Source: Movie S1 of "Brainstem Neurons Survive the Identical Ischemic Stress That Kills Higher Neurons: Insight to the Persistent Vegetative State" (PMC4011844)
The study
The authors deprive live slices from rat and mouse brain of oxygen and glucose (OGD) to mimic loss of blood flow, and compare how different brain regions respond, using light transmittance imaging, whole-cell patch recording and two-photon microscopy.

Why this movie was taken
It is part of the light transmittance imaging of higher brain regions. A live parasagittal slice (slices are 400 µm thick, kept at about 36°C; whether this one is rat or mouse is not stated) is lit with near-infrared light. Labels mark neocortex, hippocampus (hipp) and striatum. The gray view is the bright-field slice; the colored view shows percent change in transmittance from the first, control image. Blue to yellow means more light passes, read as cell swelling; purple means less light passes (more scatter), read as neuronal damage. OGD lasts 10 min, followed by control saline, followed for about 20 min. Single panel; frame interval and scale bar are not given.

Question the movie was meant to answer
Does light transmittance change in each labelled region during and after OGD, and if so when, where and in which direction?

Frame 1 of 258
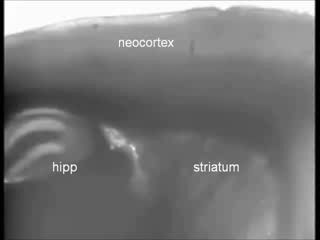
This living slice holds three grey-matter regions in one plane, so their neurons and glia will meet the same energy loss together. Neocortex lies under the pial edge, and myelinated axons, which scatter light strongly, probably form the dark band beneath it. Below, the hippocampus shows pale arcs, probably the dendrite-rich layers of CA1 and dentate gyrus, with a thin dark line between the upper arcs that fits the CA1 pyramidal cell bodies. The very bright gap between hippocampus and striatum is probably lateral ventricle, where little tissue blocks the light.

Normally, oxygen and glucose supply the ATP that drives the Na⁺/K⁺-ATPase, which keeps neurons polarized and limits their volume. In other slice work, OGD stalls this pump within minutes; neurons then depolarize en masse, often as a spreading wave, and take up ions and water. Swelling raises transmittance, whereas later beading of dendrites scatters light and lowers it. The experiment asks whether each region follows this course.

Here the tissue is seen in plain bright field, with its layers distinct and no change map yet. Its light and dark areas therefore report resting anatomy, not injury; one image cannot show cell health or whether OGD has begun.

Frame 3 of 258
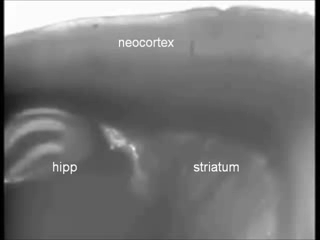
The slice shows no visible response yet: neocortex, hippocampus and striatum keep the same brightness, layering and borders across these three frames. The slight softening of texture in the striatum is image compression settling, not cells changing volume.

This stillness fits tissue whose neurons and glia are holding their volume, but it is weak evidence. The map of percent change has not appeared, small swelling would be hard to see in plain bright field, and the movie may simply be holding one labelled anatomical image. The frames therefore cannot tell us whether the Na⁺/K⁺-ATPase is still keeping pace or whether OGD has started. What they do give is a stable anatomical reference, so a later signal can be assigned to a particular region or layer.

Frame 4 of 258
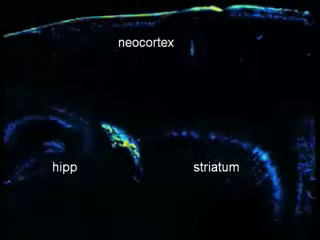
The cells of all three regions still appear to be holding their volume, because the bulk of neocortex, hippocampus and striatum lets through almost the same light as in the control image. The movie has now switched to the map of percent change, so the sudden difference from the last frame is a change of display, not a response of the tissue. It also supports the idea that the opening frames were one held anatomical image.

The signal that does appear traces borders: the pial edge, the ventricle, the striatal margin and the hippocampal layers. Neurons swelling from pump failure should fill grey matter, often as an advancing front, so this pattern more probably reflects the slice shifting slightly against its control image. Slight early swelling in the hippocampal dendritic layers cannot be excluded. If OGD has begun, which the frames do not show, ion pumping has probably not yet failed widely.

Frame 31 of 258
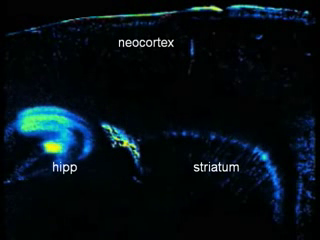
Hippocampal cells are now swelling in a wave, most likely anoxic depolarization: pumps fail locally, neurons depolarize together, and released K⁺ and glutamate push their neighbours over threshold. Transmittance first rises weakly in the curve facing the ventricle, probably CA3. A stronger signal then appears in adjoining CA1 and runs along it away from the ventricle, while another part reaches inward to the probable dentate gyrus or hilus, now the strongest spot. The sharp edge against unchanged tissue ahead favours propagation over simultaneous failure.

Swelling in CA1 forms bands on either side of a weaker line, fitting dendritic layers flanking the pyramidal cell bodies. Dendrites and astrocytes probably take up much of the water, although transmittance cannot separate them. The faint curve signal in frame 4 may therefore have been early swelling.

Neocortex and striatum show no comparable front, only faint specks and streaks. OGD is probably under way, and hippocampus has failed first; no loss of transmittance signals damage there yet.

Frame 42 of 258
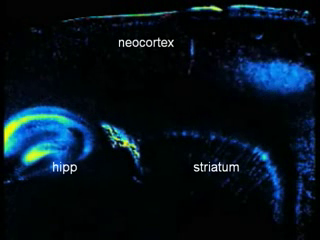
Frontal neocortex has now failed too, from a focus of its own. Scattered specks in its middle layers strengthen slowly, then within a few frames merge into a solid patch that spreads mostly along the layers and back toward the hippocampus. Quiet cortex separates the patch from the hippocampus, so the hippocampal wave probably did not invade. More likely, local pumps fell behind until K⁺ and glutamate crossed threshold, which fits the slow build-up and rapid ignition. The faint cortical specks noted earlier may therefore have been partly early swelling.

In hippocampus, the wave runs along CA1 beyond the imaged field, while the inner focus lengthens along the probable dentate gyrus. Behind the front, a narrow CA1 band stays strong but neighbouring layers weaken. The band lies on the line that was dark at rest, so it is probably the pyramidal cell bodies, and the weakening layers on either side are probably dendritic. Those layers may be losing water, or early dendritic beading may be offsetting the swelling; transmittance remains above control, so damage is not yet shown. Striatum still shows only its nearly unchanging border signal.

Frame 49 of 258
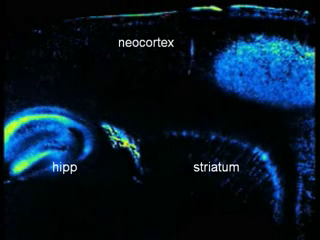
Neocortical depolarization has become a true spreading front: the swollen patch widens steadily toward the pia, toward the white matter and back toward the hippocampus, with a rounded, fairly sharp edge against quiet cortex. Earlier I described spread mostly along the layers; it now crosses them just as clearly. This suggests diffusing K⁺ and glutamate recruit neighbours whose pumps are already failing.

Superficial cortex gains the most transmittance. The deep and rear edges are just as new but weaker, so this is probably a layer difference, perhaps from dense apical dendrites, rather than a property of every front. Behind it, the first-affected middle layers stop brightening and grow mottled with dark specks. Some swelling may be offset by new scatter, but signal below control is not evident.

In hippocampus, the strong focus moves outward along the probable dentate gyrus while tissue behind it weakens; the narrow CA1 band persists. Striatum still shows no front, so neither wave has visibly entered it.

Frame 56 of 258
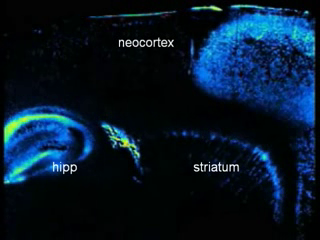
Neocortex now carries a travelling band of swelling with a changing core behind it. The front reaches almost to the pia and keeps moving back toward the hippocampus. Its deep edge advances less along the probable white matter, where there are few dendrites to swell, but at the frontal end swelling extends deeper around the striatum.

Behind the front, the upper-middle layers that swelled early lose their extra transmittance, first as scattered dark specks and then, faster in the last few frames, as a merging dark core. Dendritic beading probably adds scatter that cancels the swelling signal. Water loss is possible, so near-control transmittance here need not mean recovery, and a clear drop below control has not appeared. Superficial layers stay strongest, supporting a layer difference.

In hippocampus, the probable dentate wave reaches the edge of the field and leaves weaker signal behind, while the CA1 band persists. Striatum still shows no front.

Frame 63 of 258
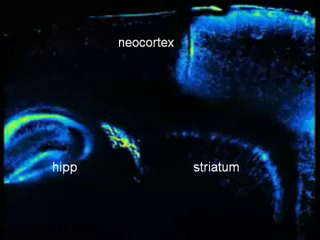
Neocortical depolarization is now a moving rim of swelling around a core that has lost its swelling signal. The rim reaches the pia and keeps travelling back toward the hippocampus. It crosses a narrow line running inward from the pia, so that structure, perhaps a vessel or a slice-holding thread, does not block K⁺ and glutamate from recruiting cells beyond it. The line's own brightening is probably an edge shifting as tissue swells.

Behind the rim, the loss of swelling does not simply repeat the order of invasion. Deep and middle layers swelled first, yet upper-middle layers clear slightly before them, and superficial layers keep their signal longest. How long a layer stays swollen therefore depends on the layer as well as on when the front passed, perhaps because dendrite density or beading differs. Dendritic beading cancelling the swelling signal still fits. The last abrupt clearing is probably exaggerated by a compression refresh, since specks in quiet cortex fade too. Transmittance is not clearly below control, so damage remains unproven. The deep frontal end also stays swollen.

The layers of the probable dentate gyrus weaken further while the narrow CA1 line holds.

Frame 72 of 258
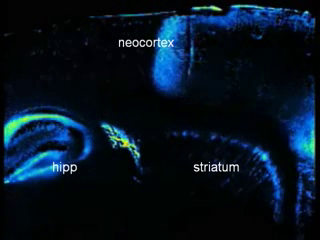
Neocortical depolarization now travels as a discrete band of swelling that reaches from the pia to the deep layers and moves back toward the hippocampus. It has passed the narrow line, and its upper part has caught up, so the front is now nearly straight. At the frontal end, a second limb strengthens as it moves deeper around the striatum, consistent with one wave spreading both ways.

Behind the band, deep cortex beside the line, swollen at the last note, has returned close to its control transmittance. Because this loss trails the advancing front along the cortex, it is probably a timed consequence of depolarization, with dendritic beading still the likely cause. The clearing is gradual before a final compression refresh removes residual specks. Superficial layers keep a weaker, thinning signal. No clear drop below control appears, so damage remains unproven.

In hippocampus, the narrow CA1 line, probably pyramidal cell bodies, stays swollen while the CA1 layers on both sides of it lose more of their signal. Striatum shows only faint streaks near its border, with no front.

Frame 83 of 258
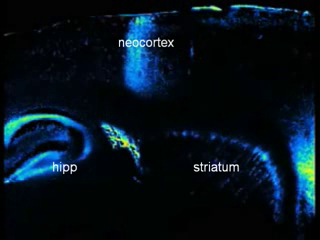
Neocortical depolarization is still recruiting fresh tissue, and the wave moves toward the hippocampus at a nearly steady pace while keeping a similar width. Its leading edge is sharp, as expected if K⁺ and glutamate tip neighbouring cells over threshold together. Its trailing edge is mottled and fades over several frames, so the later change, still probably dendritic beading, seems to start at different times in small patches of tissue. The upper part of the band now gains more transmittance.

Superficial cortex behind the wave has also lost most of its swelling signal, leaving thin remnants near the pia, so these layers are delayed rather than spared. The narrow line dims alongside, supporting the idea that local swelling had shifted its edge.

The frontal limb strengthens and moves deeper around the striatum, while its earlier upper part weakens. In CA1 only the narrow line stays clearly swollen; the layers flanking it are returning toward control. Striatum shows slightly clearer border streaks but no front, and nowhere does transmittance clearly fall below control.

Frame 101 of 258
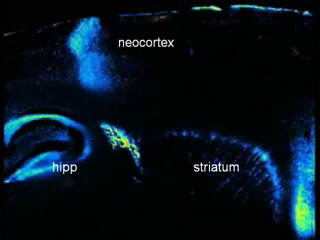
Neocortical depolarization is still recruiting new tissue, but its front is no longer straight. The upper-middle layers pull ahead into a point, with the strongest swelling there, while the deep layers and the cortex next to the pia trail. Cells in the leading layers probably reach threshold sooner, through denser dendrites, higher energy demand or closer packing that concentrates released K⁺ and glutamate. In rat barrel cortex, OGD waves also run preferentially along one layer, layer 4 (PMC5736969), although this movie cannot name the leading layer. The upper front briefly speeds up late in this interval.

Behind the band, swelling signal keeps disappearing, slowest in deep cortex. The band now lies over the hippocampus, yet the white matter between stays dark, which suggests that few neurons there can relay the wave.

The frontal limb runs deeper around the striatum, strongest near its tip and fading behind. A few faint below-control specks appear near the pia and in frontal cortex, too sparse to call damage. In CA1 only the narrow line stays swollen; striatal streaks lengthen slightly, still without a front.

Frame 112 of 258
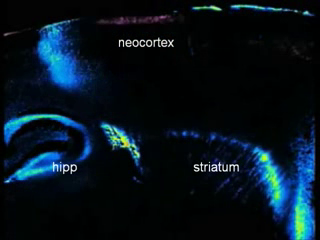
Striatum has now begun to fail, and the wave probably entered from frontal cortex. Faint swelling first crosses the dark strip between the deep cortical limb and the striatal margin, at the strip's narrow point and from the cortical side inward. Within a few frames the margin facing this bridge ignites, then fills along its length into a solid swollen strip that widens into the striatum. The order favours invasion over an independent focus: K⁺ and glutamate from failing cortex probably tipped neighbours already near threshold. The margin's slow gain in transmittance beforehand probably included such early swelling, so local vulnerability may have helped. The rest of the striatum keeps only streaks.

Neocortex shows its first sustained loss of transmittance: a thin layer beneath the pia, already passed by the wave, falls below control and extends rearward after it. This supports dendritic beading as the delayed consequence, perhaps of apical tufts in layer 1, although a pial edge shift may contribute. Deeper cortex behind the wave stays near control.

The cortical wave still moves rearward, its upper part now mottling and narrowing, while the frontal limb moves deeper, out of the field. The narrow CA1 line stays swollen.

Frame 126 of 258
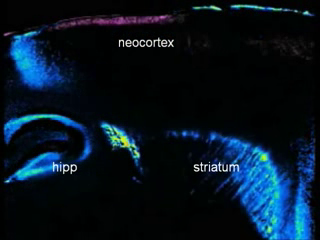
Striatum now carries its own spreading depolarization: swelling advances from the frontal margin deep into the striatum and along its upper border toward the hippocampus. Narrow dark, oblique lines divide the swollen tissue, probably myelinated fibre bundles. Neurons and glia between them swell while the wave still passes, so the bundles do not stop K⁺ and glutamate from recruiting cells beyond. The first-affected margin weakens and becomes speckled, perhaps early beading, but stays above control. Weak swelling has broadened along the deeper part of the dark strip toward cortex, so the two swollen regions are now joined there, in keeping with entry from the cortical limb, which itself is fading.

In neocortex, the wave nears the rear of the field. Below-control transmittance beneath the pia strengthens and extends rearward behind it. That delayed, ordered spread favours dendritic injury over a simple edge shift, although recovery has not been tested. A faint below-control patch is also becoming clearer in frontal cortex. The narrow CA1 line remains swollen.

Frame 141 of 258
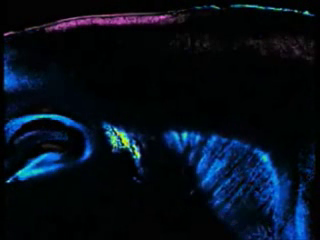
Striatum is now repeating the neocortical sequence: its depolarization front keeps moving toward the hippocampus while tissue behind it loses the swelling signal. Striatal cells just behind the front gain most transmittance, whereas the interior darkens from frame to frame and, in its deep frontal part, clears to near control late in the interval. Dendritic beading, perhaps in the spiny projection neurons, probably adds the cancelling scatter. A thin frontal margin outlasts the tissue inside it, so its weakening was not a simple first sign of beading. Swollen spots at the rear upper border strengthen and grow inward as wedges, still partly separated from the main front, perhaps a second focus or tissue already near threshold.

The neocortical wave is leaving the rear of the field, its upper part fading before the deeper part. Below-control scatter beneath the pia intensifies, and the frontal patch spreads slightly, both still fitting dendritic injury. In hippocampus, a faint below-control streak appears along the probable dentate molecular layer, with only a trace above the CA1 line. That line stays swollen, while the CA1 dendritic layers beside it are otherwise near control.

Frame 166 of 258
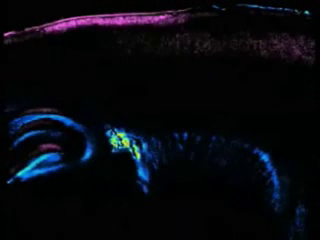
Striatal depolarization is running its course: the wave reaches the ventricular border and turns deeper along it, while striatal cells behind it lose their swelling signal. The wedges near the upper border proved to be part of this spread, lengthening and recruiting tissue toward the ventricle. The main deep front advances only a little, then breaks up and fades; tissue beyond it shows no swelling, perhaps because a less excitable region such as globus pallidus begins there. By the end only the margins stay swollen. The interior is near control, not below it, so beading remains a guess and damage is unproven; the final clearing is probably sharpened by a compression refresh.

The neocortical wave has left the field. Below-control scatter now spreads rearward along upper-middle layers from frontal cortex, while the subpial band strengthens, again favouring delayed dendritic injury. In hippocampus, the below-control band is clearest in the probable dentate molecular layer, and fainter ones emerge on either side of the CA1 pyramidal line. That line and the probable dentate granule cells or hilus stay swollen, so the response is strongly layer-specific.

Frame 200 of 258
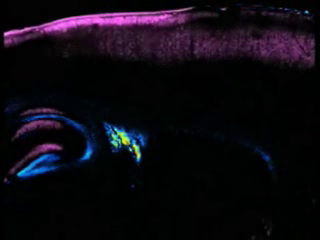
Neocortex and hippocampus now move from swelling to lasting loss of transmittance, most probably because dendrites bead. In neocortex, the sparse below-control patches in the upper-middle layers deepen and merge into a continuous band reaching rearward, along the path the wave took, while the subpial band strengthens. The trend is gradual, though compression refreshes probably sharpen its steps. Deep layers stay near control, with a fairly clear border.

CA1 separates by layer: scatter grows on both sides of a narrowing swollen line. These flanks are probably stratum oriens and radiatum, where dendrites lie, so the contrast with the probable pyramidal cell bodies is now one of direction as well as strength. Likewise, the probable dentate molecular layer darkens while the adjoining granule cells or hilus stay swollen.

Striatum loses most of its remaining marginal swelling but shows no broad below-control signal. Near-control transmittance there cannot distinguish recovery from swelling offset by scatter.

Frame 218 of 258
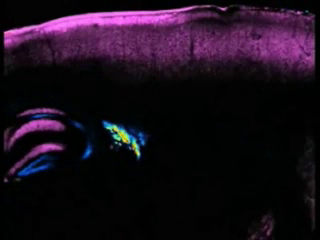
Injury-like scatter is still building in neocortex and hippocampus, with no sign of recovery. The movie does not mark when control saline returns; if it is already back, restored oxygen and glucose have not reversed the change. In neocortex, the below-control band fills in and extends toward the rear, the last tissue the wave reached, and its lower edge creeps deeper. The border with deep layers therefore partly reflected delay, although most deep cortex remains near control.

In hippocampus, both CA1 dendritic flanks and the probable dentate molecular layer darken, fitting continued beading, while the swollen pyramidal line thins and separates from the curve facing the ventricle. The flanks end abruptly near that curve, probably the CA1–CA3 border, so CA3 dendrites may bead less.

Striatum's last frontal swelling fades away, yet its interior still shows no broad loss of transmittance. A small patch at its deep frontal end, swollen earlier as the striatal wave passed, now falls below control, so tissue crossed by that wave is not uniformly spared. The strong ventricular signal persists and is probably edge movement, not swelling.

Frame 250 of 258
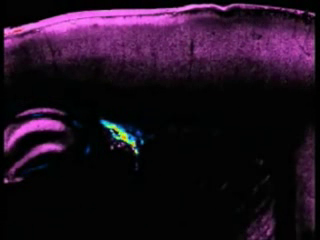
Injury-like scatter keeps building after the waves have passed, while the last hippocampal swelling fades. In the frontal cortical limb beside the striatum, a strip swollen earlier now falls steadily below control, so its dendrites probably bead too, later than those of dorsal neocortex. The dorsal band creeps slightly deeper, and cortex below the pial zone does not move back up from below control. Just beneath the pia the loss weakens for a time, and in frontal cortex it stays weaker, as the pial edge shifts outward, so signal in that thin zone is partly tissue movement rather than recovery.

In hippocampus, the dendritic flanks and probable dentate molecular layer stay dark, while the pyramidal line, the probable granule cells or hilus and the curve shrink to remnants. Their cells may be losing water, or new scatter may be cancelling swelling. Faint scatter now extends past the flanks toward CA3, so its sparing may partly be delay.

Striatum's interior stays near control, but sparse oblique below-control flecks appear near its frontal margin, and the deep frontal patch enlarges. The flecks resemble the fibre bundles in orientation, so small tissue shifts remain possible.

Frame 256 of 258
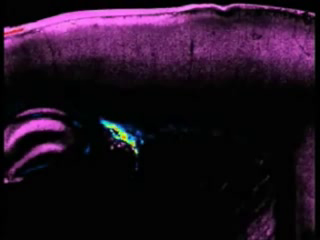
The slice has nearly reached a plateau: neocortex and hippocampus keep their injury-like scatter, and no new depolarization front appears. The dorsal cortical band, both CA1 dendritic flanks and the probable dentate molecular layer hold their extent and strength. If control saline is back, as the stated timing suggests, restored fuel has not reversed this change, which fits dendrites that stay beaded. Longer recovery remains untested, and transmittance alone cannot show whether these neurons are dead.

Striatum's interior also stays near control, so its cells passed through a swelling wave without the broad later scatter seen in cortex. They may have recovered volume, or scatter may be offsetting residual swelling; recordings or dendrite imaging would be needed to decide. Faint above-control specks reappear along its upper border near the ventricle, but they come in abruptly and do not spread, so a compression refresh is likelier than renewed swelling. The rear pial edge shifts slightly further, probably as the tissue moves.

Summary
Ion pumps powered by oxygen and glucose keep neurons polarized and limit cell volume. As fuel ran out, each region probably depolarized en masse, swelled, and recruited neighbours through released K⁺ and glutamate. Hippocampus swelled first (frames 13–49). Frontal neocortex ignited separately (about frame 40), and its wave swept rearward, leaving the field by about frames 150–160, while another limb ran deep around the striatum. From that limb, faint swelling crossed to the striatal margin (frames 95–109), which ignited at frames 109–112; the striatal wave faded by frame 166. Behind the waves, swelling signal was lost, for longest in superficial cortex and the probable CA1 pyramidal line. Transmittance then fell below control, beneath the pia from about frame 103, in the probable dentate molecular layer from about frame 141, in the CA1 dendritic flanks from about frame 166, and across upper neocortex by frame 200. This loss, probably dendritic beading, persisted to the end. Striatal interior returned to near control.

Frames should not be read as minutes. Spread evenly over 30 min, one frame would be about 7 s and the cortical wave would cover only about a third of a cortical depth per minute, well below the 1.7 mm/min reported along layer 4 of rat neocortex during OGD (PMC5736969).

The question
All three regions changed. Transmittance first rose as a moving front in hippocampus (frames 13–49), neocortex (frames 40–150) and striatum (frames 109–166). It later fell below control in superficial to middle neocortex, the frontal limb, the CA1 dendritic flanks and the probable dentate molecular layer (frames 103–258), without clear recovery; changes just beneath the pia are confounded by edge movement. Striatum showed no broad fall, only flecks and a deep frontal patch. The movie answers direction, place and order clearly, but timing only as order, because neither OGD onset nor offset is marked. It shows one slice without an untreated control, and cannot prove depolarization, beading or cell death.

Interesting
1. In cortex and hippocampus, late scatter closely follows tissue that was palest at rest (frames 1, 256), so dendrite-rich, myelin-poor layers may be most vulnerable. The match fails in striatum: much of it was nearly as pale as middle cortex and swelled, yet only its palest deep frontal patch fell broadly below control. In Movie S2, a coronal slice given ouabain, striatum did fall broadly below control, so striatal tissue can show this change. Whether it was spared, delayed or still partly swollen here is open; two-photon imaging of striatal dendrites would decide.

2. Hippocampus and neocortex ignite at separate foci with white matter staying dark between them, but striatum is probably invaded from cortex. Swelling bridges the dark strip from the cortical side first, and the facing striatal margin ignites next (frames 95–112). The order is clear; that K⁺ or glutamate carried the wave is a guess. Cutting the strip, or recording K⁺ on both sides, would test this.

3. CA1's probable pyramidal line stays swollen long after its dendritic flanks begin to scatter more, fading only toward the end, and the CA3 curve shows little scatter. Somata and dendrites may respond differently, and CA3 may resist beading. The layering is clear, the cell assignment probable. Imaging labelled CA1 and CA3 neurons through longer recovery would test it.

